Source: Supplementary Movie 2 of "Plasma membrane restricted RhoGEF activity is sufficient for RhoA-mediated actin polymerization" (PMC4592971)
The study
The authors use a FRET biosensor for RhoA and a rapamycin-induced dimerization system to control where in living cells the catalytic DH domain of p63RhoGEF sits, and test what this does.

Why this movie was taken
It tests the system in mouse N1E-115 neuroblastoma cells, serum-starved to grow neurites. Cells express a non-fluorescent plasma membrane anchor (Lck-FRB-ECFP(W66A)), the DH domain as RFP-FKBP12-cDH, which rapamycin should link to the anchor, and the DORA-RhoA biosensor (higher YFP/CFP ratio means more GTP-loaded RhoA). Rapamycin (100 nM) is added at about 125 s and serum (FBS, positive control) at about 540 s, according to the matching figure. Confocal, thick optical slice (about 3.5 µm). Panels are not named in the file; from the matching figure, probably A: RFP intensity; B: summed CFP+YFP intensity; C: YFP/CFP ratio (colour scale 0 to 2.5); D: probably the ratio colours weighted by intensity, with stimulus and clock. Clock 0 to 874.8 s, about 4.2 s per frame if evenly spaced. Scale bar 20 µm.

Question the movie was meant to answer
Do the RFP distribution, RhoA biosensor ratio and cell shape change after each addition, and if so when and where?

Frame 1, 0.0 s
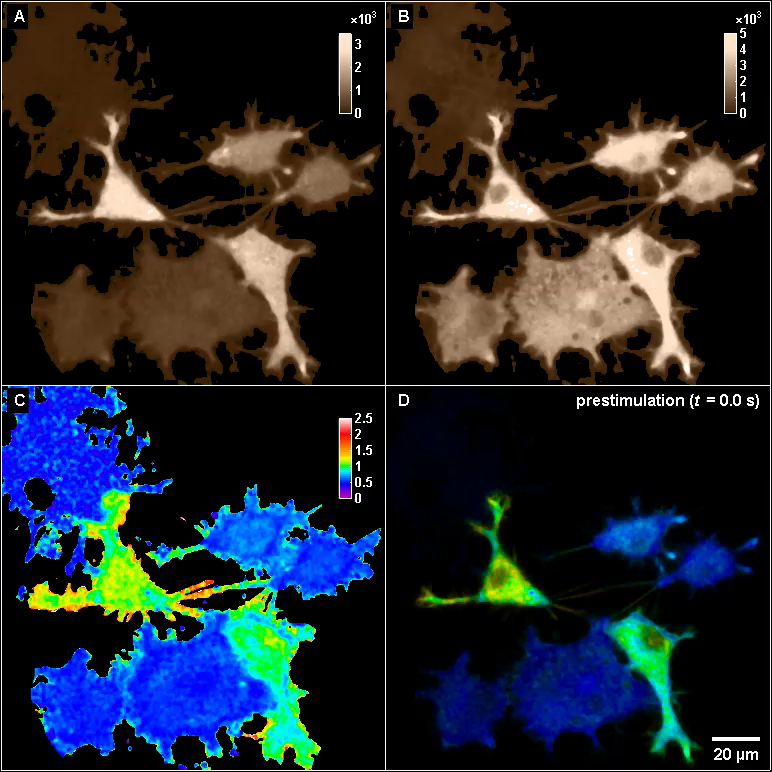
These neuroblastoma cells carry a switch for moving a RhoA activator. RhoA cycles between GDP- and GTP-bound states, and RhoGEFs load the GTP; active RhoA, through ROCK, drives myosin contraction, which in neuronal cells retracts neurites and rounds the body. Full-length p63RhoGEF normally sits at the plasma membrane and is switched on by Gαq, but here only its catalytic DH domain is used, without its own targeting. Rapamycin should tether it to the Lck anchor, testing whether placement at the membrane is enough to activate RhoA. Serum, whose lipids such as LPA act through receptors and endogenous RhoGEFs, then checks that the pathway and sensor still respond.

Before stimulation, the cells are spread, and several hold neurites or thin processes, as expected when starvation keeps contractility low. RFP-cDH fills the cell bodies without a clear membrane rim, so it looks largely cytosolic; the biosensor is dimmer over nuclei. The flat cells and the right-hand pair have low ratios, about 0.5, whereas the triangular neurite-bearing cell is near 1 to 1.5 and the elongated lower cell somewhat less. These two also carry the most RFP-cDH, so abundant cytosolic DH domain is possibly leaking some basal RhoA activation, though sensor expression or RFP signal bleeding into the YFP channel could contribute. Each cell is therefore best judged against its own baseline.

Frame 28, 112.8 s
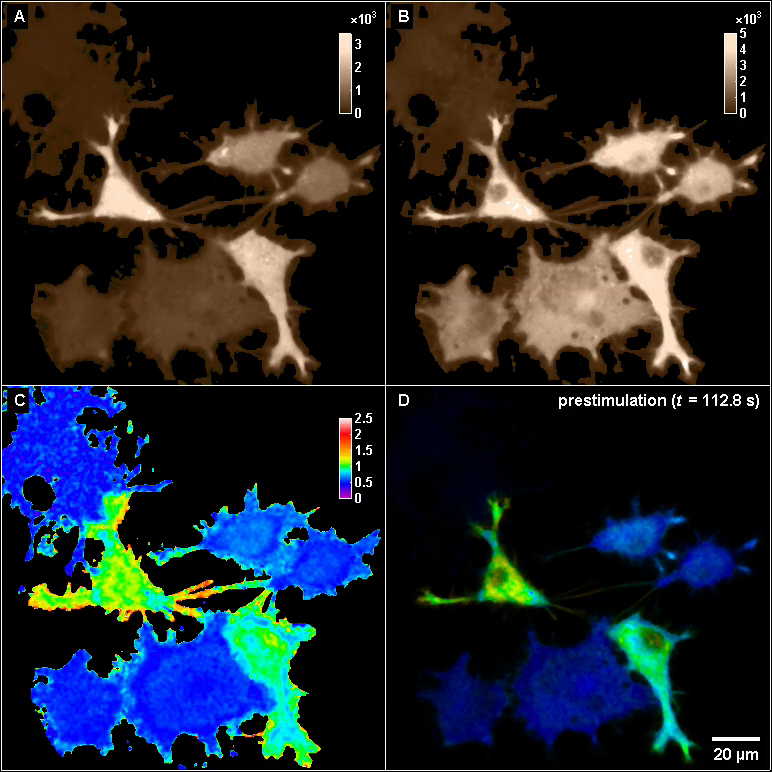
The neurite-bearing cells hold a steady state through almost two minutes before stimulation. RFP-cDH remains spread through the cell bodies with no membrane rim forming, so without rapamycin the DH domain does not gather at the Lck anchor on its own. Each cell also keeps its own RhoA biosensor level: the flat cells and right-hand pair stay near 0.5 to 0.65, and the triangular and elongated cells stay near 1. If these ratios report RhoA, GTP loading by GEFs is probably balanced by GTP hydrolysis, which GAPs speed up. The triangular cell's left neurite reads slightly lower by the end, a small drift that could be sensor bleaching as easily as less RhoA-GTP.

Major neurites stay in place, so whatever raises the baseline of the high-ratio cells is not causing visible contraction on this timescale. The large flat cell is not fully still: its sensor-rich cytoplasm draws in by up to about a micrometre toward its centre, covering some 6% less area. That slow creep needs no rapamycin, so only a change in its pace would count as a response there. A sustained ratio rise or retraction in the other cells should stand out clearly.

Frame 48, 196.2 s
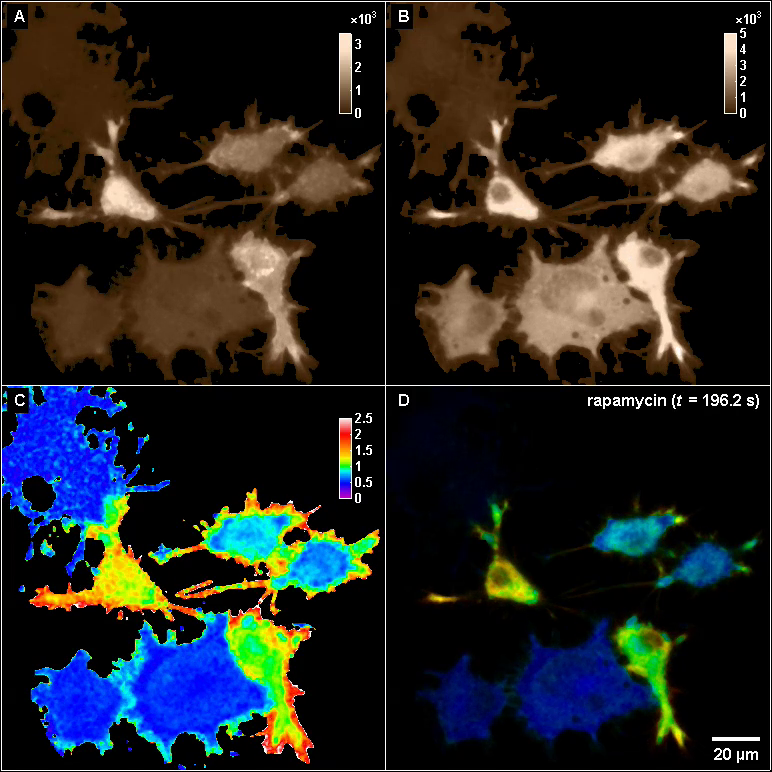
Rapamycin is moving the DH domain to the cell margins and turning it into an active RhoA switch. In the right-hand pair, RFP-cDH falls by about a fifth in the bodies, while in the thin margins it brightens by roughly half within about 40 s of rapamycin, before the sensor there changes much. That opposite change fits capture by the membrane anchor. RFP-cDH also thins from the elongated cell's cytoplasm, leaving brighter signal in and beside its nucleus; in the study's Supplementary Movie 1 a nuclear pool likewise stays behind, so trapped nuclear protein and anchor on internal membranes are both possible.

Within about 10 to 17 s of rapamycin, the biosensor ratio climbs in neurites and cell margins. By 196 s the pair's margins have roughly doubled to about 1.2, with tips near 2, while their centres rise less. Thin processes have much membrane per volume, so tethered GEF would load RhoA most visibly there. Ratio rises in bodies as RFP falls, which argues against bleed-through there.

Contraction has already begun. From about 150 s, some 25 to 30 s after rapamycin, the base of the triangular cell's left neurite pinches, losing about two thirds of its sensor-filled cytoplasm by 180 s and trapping a packet farther out, and the elongated cell's foot loses nearly 40% by 196 s. Probably ROCK-driven myosin is squeezing these processes. The RFP-poor flat cells stay near 0.5 except for slightly raised edges, suggesting the response depends on cDH dose.

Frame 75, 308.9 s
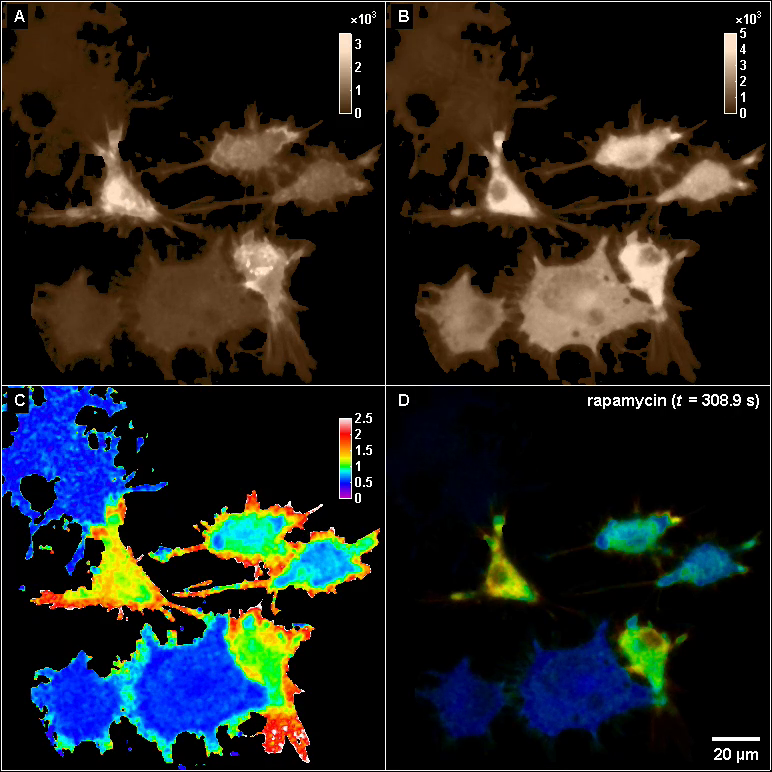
RhoA-driven contraction now empties whole processes. The elongated cell pulls the contents of its forked foot and shaft toward its body at about 0.14 µm per second: roughly half the foot's sensor-filled cytoplasm is gone by about 205 to 210 s and almost all by 271 s, and the body becomes compact. A thin, streaked fan stays behind, so adhesions probably still hold that membrane while ROCK-driven myosin empties it. RFP-cDH stays in the fan more than the sensor does, so RFP per sensor there rises about two and a half fold, as expected of membrane-bound cDH left behind when cytosol leaves. In the triangular cell, the packet trapped in the left neurite slides toward the body and leaves the outer half empty, while cytoplasm from the tip of the upper process moves inward.

RhoA biosensor ratios reach about 2 in the emptied fan, although background, or RFP leaking into a now weak YFP signal, can inflate such dim regions. The right-hand pair's margins rise a little further, and the short processes between the two cells empty while longer ones persist. The upper cell of the pair now shows RFP-cDH as a bright partial outline, direct support for a membrane position. In the contracting bodies RFP-cDH is streaky and patchy, possibly folded membrane. The large flat cell keeps creeping inward no faster than before rapamycin, and both flat centres stay near 0.5, so strong contraction follows cDH dose.

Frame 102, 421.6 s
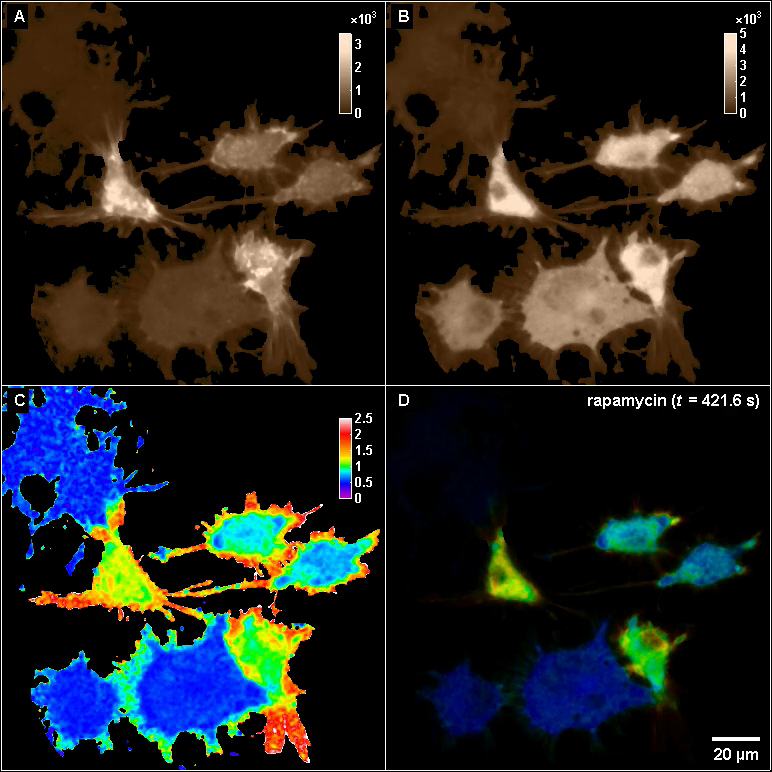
The triangular cell carries on the contraction it had begun, while RhoA activation elsewhere settles to a plateau. The packet of cytoplasm from its left neurite merges with the body by about 350 s, and the bright sensor-filled cytoplasm of its upper process withdraws by about 5 µm toward the body, not yet completely. Sustained ROCK-driven myosin tension probably squeezes out this cytoplasm, while adhesions hold the remaining membrane as thin, streaked traces.

The emptied parts of both processes show ratios near 1.5 to 2, whereas the triangular and elongated cell bodies drift slightly lower. This need not mean RhoA is switching on in one place and off in another: draining leaves mostly membrane, and a thickening body adds less active cytosolic sensor to the optical slice. GAP activity or sensor bleaching could also lower the bodies. The emptied fan eases slightly too but stays high.

RFP-cDH gathers into brighter patches along the triangular body's base, possibly folded or blebbing membrane. The upper cell of the right-hand pair keeps its RFP outline and active margins without losing its long process. The lower cell draws into a tapered shape along its process, perhaps through modest tension. The RFP-poor flat cells keep a ratio near 0.5 and shrink only slowly.

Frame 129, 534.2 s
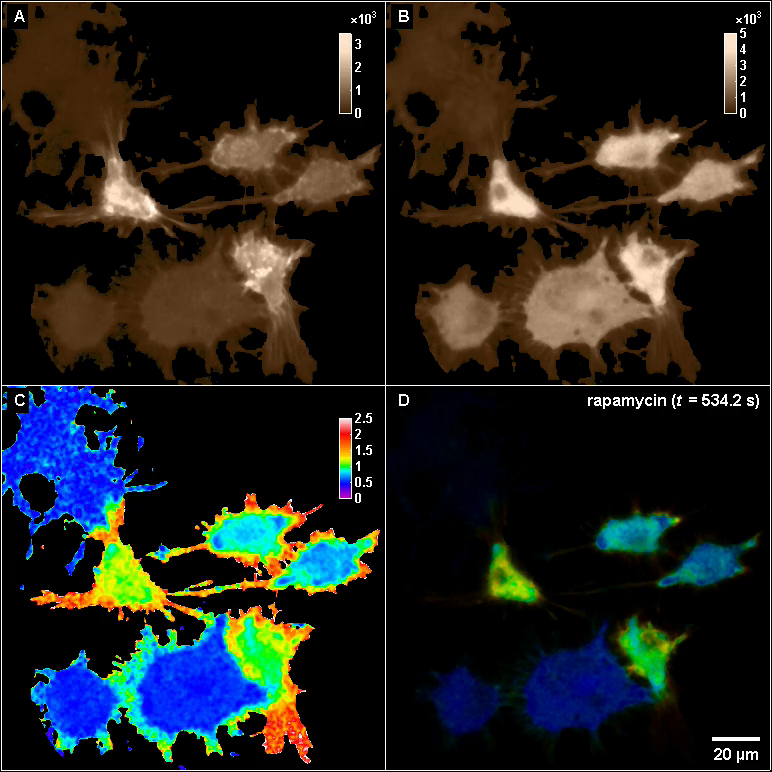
The contracted cells approach a new steady state, with cDH still redistributed more than 400 s after rapamycin. The elongated body stays compact, but the triangular cell is still finishing: the sensor-filled stump of its upper process withdraws another 6 to 7 µm and its middle stretch is now nearly empty. Emptied processes do not refill. RFP-cDH remains patchy over both bodies and outlines the upper cell of the right-hand pair, with no return to an even cytosolic spread, so the tether appears to persist. The emptied left neurite and fan ease slightly in ratio but stay above 1.5, which could reflect GAP activity, weaker signal or bleaching. The right-hand pair keeps high margins.

The flat cells go on drawing in their sensor-rich cytoplasm slowly, by some 5 to 9% over these two minutes, and the thin margin between them reads about 0.8 to 1. The large cell has done this since before rapamycin and has not sped up, so its creep is better read as background drift, perhaps slow relaxation of a spread cell or an effect of imaging, than as a cDH response. Serum is not yet marked, so this slow pace is the baseline for judging it.

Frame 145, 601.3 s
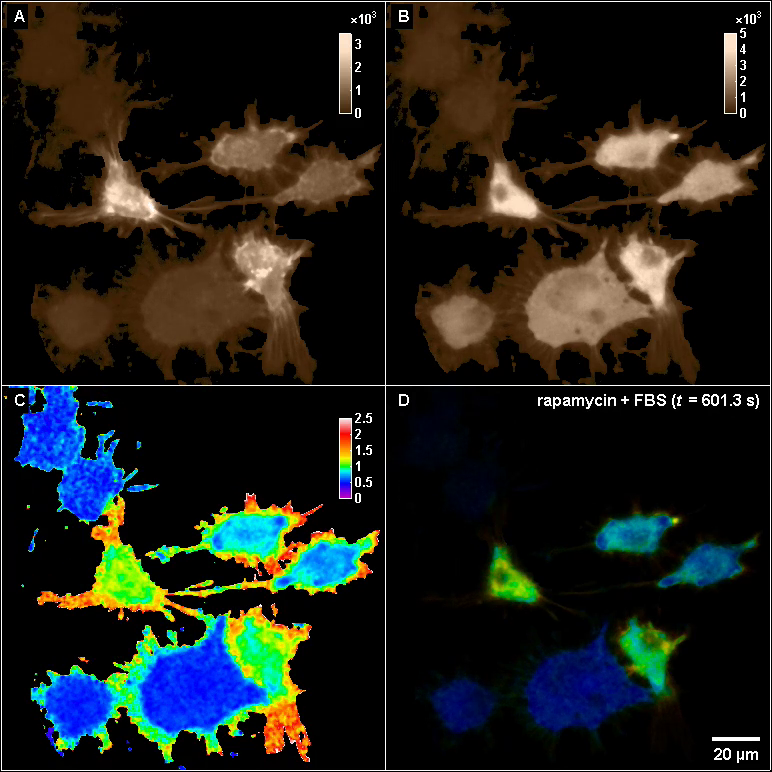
Serum now makes cells that hardly responded to rapamycin contract. It is first marked at 542.6 s, and from about 560 s two groups pull in together. The broad, faint cells beside the triangular cell's upper process lose more than a quarter of their detectable area by 601 s, becoming two compact bodies joined by a narrow contact, with faint membrane left behind. The smaller lower flat cell, which had been shrinking slowly, abruptly rounds up and loses about a quarter of its sensor-rich area. The shared start about 20 s after serum makes this probably receptor-driven and independent of cDH. In neuronal cells, serum lipids such as LPA are known to retract processes through G12/13-coupled receptors and Rho (PMC3164175), with ROCK downstream.

The faint cells' ratio stays near 0.5 to 0.6. They may express so little sensor that autofluorescence hides RhoA activation, so shape is the better evidence here. The smaller flat cell's centre also stays near 0.5, while the thin margin toward its neighbour rises to about 0.9 to 1.

The cDH-rich cells and right-hand pair add no obvious further activation or retraction. Their RhoA may be near its ceiling at the margins, but the bodies' ratios are already back near baseline, so weak receptor signalling in these cells could equally explain it.

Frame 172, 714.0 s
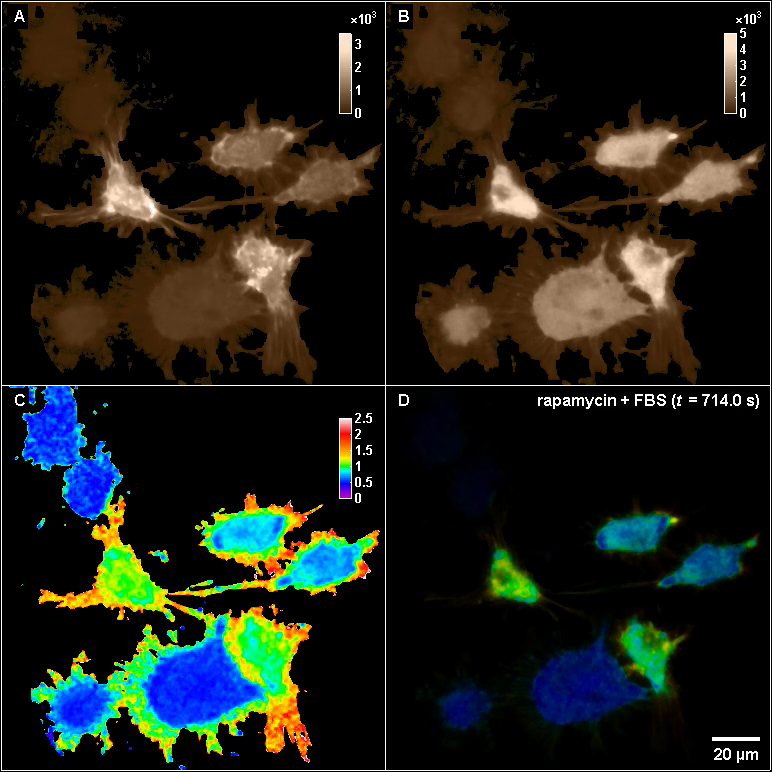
Serum-driven contraction now runs to completion in some cells and quickens in another. The dimmest cells finish compacting by about 640 s and lose most of their remaining fine processes. The smaller lower flat cell rounds up until about 690 to 710 s, ending with less than half of the sensor-rich area it had before serum. The large flat cell's slow inward creep more than doubles in pace, from about 40 to 110 µm² per minute. Because this follows the serum response of its neighbours, LPA-type receptor signalling is the likelier cause, though the creep itself is older. The thin margins left between the flat cells widen and rise to about 1, while their centres stay near 0.5, so any RhoA-GTP rise is confined to the periphery or is partly a thin-edge effect.

In the right-hand pair, the upper cell's process toward the triangular cell thins and becomes discontinuous in detectable signal from about 640 s, leaving an isolated remnant. Its body hardly changes size and keeps its bright RFP-cDH outline. Serum may add tension to that from rapamycin, or the thin process may simply be fading from view.

The triangular and elongated cells hold their shapes; emptied processes remain high, with the left neurite drifting slightly lower.

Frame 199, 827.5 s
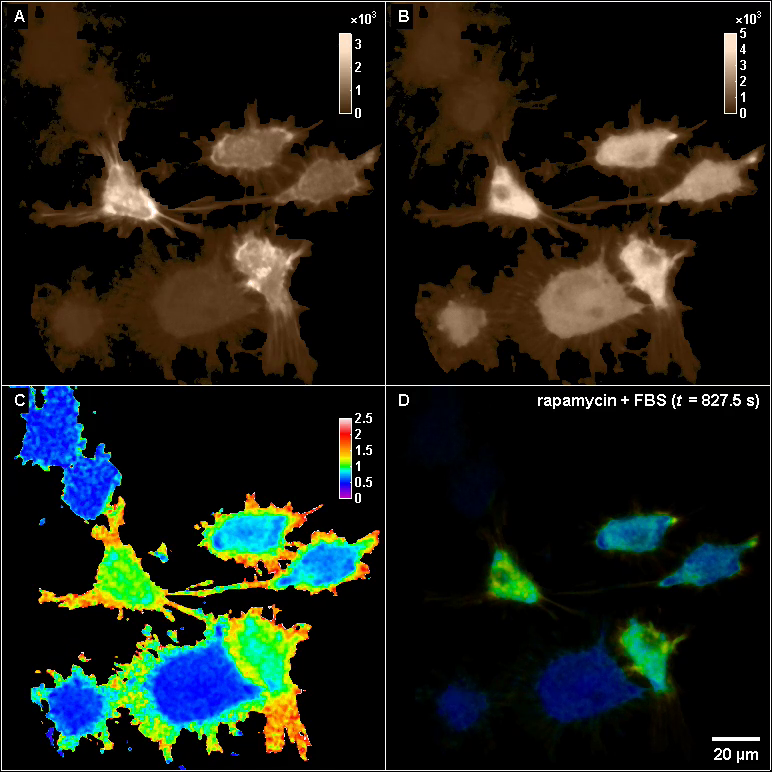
The cells are close to a contracted steady state, and slow shortening continues mainly in the large lower flat cell; its smaller neighbour has stopped shrinking. The large cell draws its sensor-rich cytoplasm in by about 3 µm further from the side facing that neighbour, and its pointed tip near the elongated cell shortens slightly. Its pace, about 75 µm² per minute, is falling but still above that before serum. The thin membrane between the two stays behind, patchy and at about 0.8 to 1.2, while both centres remain near 0.5. Gradual myosin tension working against persistent adhesions would explain this; serum probably sustains it, on top of the creep that was present all along.

The cDH-rich cells do not re-extend or refill their processes about 700 s after rapamycin, and RFP-cDH stays patchy, consistent with a durable tether. The elongated body's ratio is now only slightly above its prestimulation value, through bleaching, thickening or GAP activity, yet the body stays compact. The right-hand pair and the dimmest cells hold their shapes.

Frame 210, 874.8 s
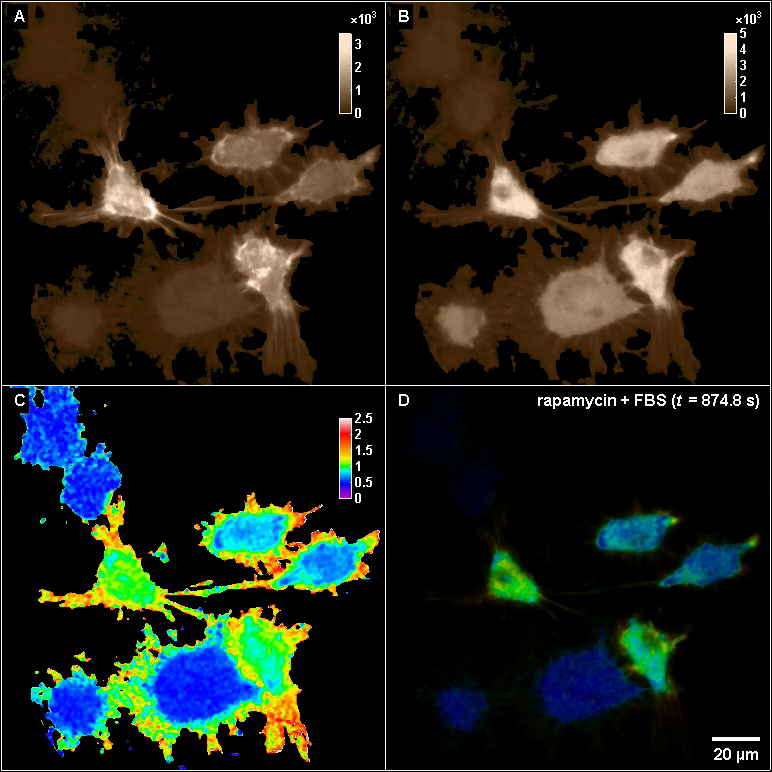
The cells end the recording in a maintained contracted state, about 750 s after rapamycin and 330 s after serum. The triangular and elongated bodies stay compact with patchy RFP-cDH, and their emptied processes neither refill nor detach, so tension and the remaining adhesions appear balanced. The large flat cell draws in by about another micrometre at a slowing pace. The triangular body and its left neurite read slightly lower in ratio, a continuing slow drift that bleaching or GAP activity could explain; it brings no relaxation of shape.

Across the movie, cDH redistribution and the RhoA biosensor rise came within about 10 to 20 s of rapamycin, the first pinching of processes followed at about 25 to 30 s, and emptying then took minutes, strongest in cDH-rich cells. That order supports membrane-tethered cDH driving RhoA, although proving that location matters needs cells without the anchor; other work reports that this DH domain activates RhoA at the plasma membrane but not at mitochondria (PMC5992656). Serum's clearest effect was contraction of the dimmest cells and the smaller flat cell, with faster shortening of the large one. Their centres showed no matching ratio rise, so here serum confirms contractility better than sensor response.

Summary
These neuroblastoma cells turn RhoGEF position into contraction: rapamycin should link the DH domain (cDH) to the Lck membrane anchor, where it loads RhoA with GTP and, presumably through ROCK and myosin, raises tension. Before rapamycin (first marked at 121 s), the neurite-bearing cells held their shape, with cDH spread through the cytoplasm. Within about 10 to 20 s, biosensor ratios rose at margins and neurites while cDH fell in bodies and brightened in thin margins; one cell later showed a cDH outline. Contraction began about 25 to 30 s after rapamycin. The elongated cell emptied its foot between about 150 and 271 s; the triangular cell pinched its left neurite from about 150 s, emptied it by about 350 s, and its upper process by about 530 s. These left membrane traces and did not recover. Ratios stayed raised in the emptied fan and the right-hand pair's margins, but the triangular and elongated bodies drifted back to about baseline. The large flat cell crept inward from before rapamycin. After serum (first marked at 543 s), the dimmest cells and the smaller flat cell contracted from about 560 s, and the large flat cell sped up.

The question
The movie answers largely, for timing and place. For rapamycin, ratios rise and RFP-cDH shifts within tens of seconds, mostly at margins and processes, and contraction starts within about half a minute, mainly in cDH-rich cells (0, 196.2, 308.9 and 534.2 s). RFP-cDH moves from bodies to margins and forms a partial outline in one cell, which supports recruitment, although the anchor itself is not seen. For serum, the shape change in the dimmest cells and the smaller flat cell is clear and shares one start (534.2 versus 714.0 s), without a clear ratio rise in their bodies. In the large flat cell only the faster pace can be linked to serum. Without anchor-free or inactive-DH controls, the movie cannot show that membrane position is what matters.

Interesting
1. Contraction empties processes without detaching them. The left neurite pinches first at its base, trapping cytoplasm that then slides back to the body. Adhesions may hold membrane while myosin drives cytoplasm out. The emptying is clear; the mechanism is a guess. Imaging paxillin, a membrane dye and a volume marker, with and without ROCK inhibitor, would test it.

2. The triangular and elongated bodies stay contracted although their ratios return to roughly prestimulation values, and similar baseline ratios caused no contraction. Contraction may depend on local membrane RhoA or, once made, persist with less RhoA-GTP. Moderate confidence, because bleaching and thickening also affect the ratio, and RFP leaking into a weak YFP signal could help keep emptied processes high. An insensitive control sensor and late ROCK inhibition would separate these.

3. Ratio predicts shape poorly across cells. The right-hand pair keeps high margins yet only empties short processes and, in the lower cell, becomes tapered, while after serum the smaller flat cell loses more than half its sensor-rich area with its centre still near 0.5. Adhesion, myosin levels or sensor expression may explain this. Low confidence, from few cells; traction-force and myosin imaging across many cells would test it.

